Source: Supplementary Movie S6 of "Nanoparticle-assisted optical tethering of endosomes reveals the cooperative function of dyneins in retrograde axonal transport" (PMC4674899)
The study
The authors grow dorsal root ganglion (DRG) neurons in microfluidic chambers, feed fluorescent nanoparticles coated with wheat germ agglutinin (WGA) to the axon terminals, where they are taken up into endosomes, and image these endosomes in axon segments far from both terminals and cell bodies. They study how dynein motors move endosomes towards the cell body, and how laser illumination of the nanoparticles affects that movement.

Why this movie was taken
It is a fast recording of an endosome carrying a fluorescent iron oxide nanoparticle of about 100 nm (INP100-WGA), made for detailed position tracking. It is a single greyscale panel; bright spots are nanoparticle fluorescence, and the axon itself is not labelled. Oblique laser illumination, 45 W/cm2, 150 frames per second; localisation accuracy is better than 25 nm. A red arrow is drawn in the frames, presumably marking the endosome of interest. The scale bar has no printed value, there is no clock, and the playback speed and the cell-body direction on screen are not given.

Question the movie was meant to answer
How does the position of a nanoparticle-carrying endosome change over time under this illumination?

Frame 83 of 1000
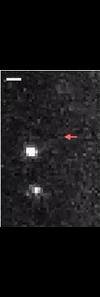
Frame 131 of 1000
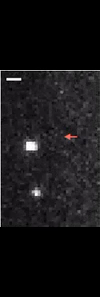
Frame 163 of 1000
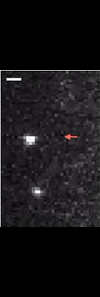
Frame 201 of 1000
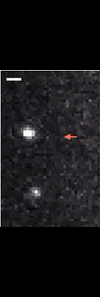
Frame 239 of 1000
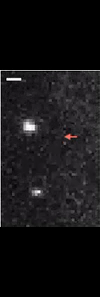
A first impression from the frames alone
Recoils end at nearly one fixed place, which tracks the cell frame better than the neighbour. Seen: the first six followed recoils (frames 86, 287, 457, 514, 628, 685) end within about a third of a bar of each other in image position, although they start from places spread over about 1.3 bars. Measured as distance from the neighbour, the same endpoints spread over about two-thirds of a bar, because the first is an outlier. The neighbour itself hopped about 0.2 bar the other way between frames 86 and 115. Inference: the endosome is probably tied to a fixed site (membrane, cortex, cytoskeleton or a long endosome tail), and that site is probably not the neighbour. This rests largely on one event and coarse pixels.

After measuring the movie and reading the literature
Tethered endosome recoils toward one resting zone
In this clip an endosome that is repeatedly pulled out and snaps back lands within about a third of a micrometre of the same place in six of seven snap-backs, as expected from the elastic tether the authors already propose; the seventh stops well short, and two of three other movies show no such tight landing place.

Two limits come first. There is no cell-fixed landmark, so a 'cell frame' cannot be tested; positions are relative to the camera. And nothing here probes the tether itself, so its existence and anchor are inferred.

What is seen is one endosome that creeps up the axon, stalls and snaps back. In frames 79-700, six of six recoils start over 1.26 scale bars and end within 0.35 bar. Where a recoil ends hardly depends on where it began (slope 0.07); shuffling recoil sizes gives endpoints this tight in 1 of 720 orders. Six other ways of reading the endpoint agree (0.33-0.44 bar). The scatter is about five times the tracking noise, so this is a zone, not a point.

Several results cut against a wider claim. The seventh recoil, outside the first reader's window, descends in steps and stops 0.7 bar short, widening the range to 0.88 bar. If endpoints are read 54-81 ms after detachment, the seven-event clustering is not significant (p=0.09). In the other movies, endpoints cluster beyond shuffling in one of three, whereas stall positions cluster in three of three. Fig. S5 shows the same for other cargo. The finding therefore applies to one endosome.

The claim that the site is 'not the neighbour' rests on one of six events. Without it the two frames are equal (SD 1.98 and 1.88 px), and the bootstrap interval includes zero. The neighbour is also an unsteady reference. It shifts in the recoil direction clearly in five of seven recoils, borderline in one and not in one. That shift was found after the fact, does not grow with recoil size, is absent in S4, and could be a brief stage or axon movement.

The best explanation is the authors' own: an elastic tether with a roughly constant rest position, stretched by dynein teams and relaxing when they detach. Fig. 3c and Fig. S2e plot this endosome with the same baseline. The text sets force proportional to distance from a tether location q0 and warns that q0 is imprecise because recoils are often incomplete. The warning accommodates the short seventh recoil, which falls after the plotted traces end; that link is inferred. The tether's chemical nature is left open. Visible stretching is unlikely: the width ratio is 1.00.

The core is already in the source. What is added is an endpoint statistic, an unplotted exception, a failure to generalise, and an uncertain neighbour shift.

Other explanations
1. Tether anchored on the neighbour. About 10%. For: in 5 of the 6 recoils the gap is as constant as the image position (SD 1.88 vs 1.98). Against: the first event's gap is 38.1 px, against 43-48 for the others, while the neighbour drifted about 7 px early.

2. Stage or whole-axon movement as the main cause. About 5%. For: shared x jitter (r=0.83); at the small recoils 503 and 675 the neighbour moves about 40-55% as much as the target. Against: in large recoils the target moves 10-25 px and the neighbour 1-2 px. Not excluded as a contributor, since background registration was uninformative.

3. Chance. Under 5% for the six (p 0.0014-0.0028), but n is six and the window was chosen by the first reader and leaves out the exception.

4. Stretching of the endosome itself, or a long tail. Under 5% for visible stretching: fitted width at stall over width after recoil averages 1.00 in 7 events, and the supplement reports under 7% widening for DiI endosomes. A tail too dim to see is not tested.

5. Tracking or saturation artefact: rejected. The fit handles clipping, and jump times and sizes match Fig. S2e and Fig. 3c.

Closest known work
Nearest is the source itself, PMC4674899 (opened): same endosome, same recoils, one elastic tether with a rest position q0. Left as new: the endpoint-scatter test, the unplotted seventh recoil, the neighbour-frame comparison and the neighbour shift.

PMC11785820 (opened by keyword): tracking of WGA-particle cargo in DRG axons, 1-5 active dyneins; cites the source as perturbing. No fixed recoil site in the passages returned.

PMC6823667 (opened by keyword): review of axonal crowding; only bibliography entries returned.

Seen only in search listings, not opened: PMC2850365 (forces on magnetic endosomes) and PMC13015778 (cargo moving with microtubules).

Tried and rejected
- Endpoint clustering as a general rule: against it, S3 and S5 fail, and Fig. S5 shows scattered ends.
- All seven recoils with endpoints at 54-81 ms: clustering not significant.
- Subtracting 0-1.25 of the neighbour's motion: does not reduce the scatter of the six endpoints, but the image-frame advantage disappears without event one and its bootstrap interval includes zero.
- Background registration to detect stage motion: uninformative.
- Neighbour shift: no dose-response with recoil size, absent in S4, weak at 447 and 835.
- Visible stretching: width ratio 1.00.
- The automatic list's first S6 entry (frames 1-7) is a shift of both spots at the start of the file, not counted as a recoil.
- Seven literature searches: the source was the closest match.

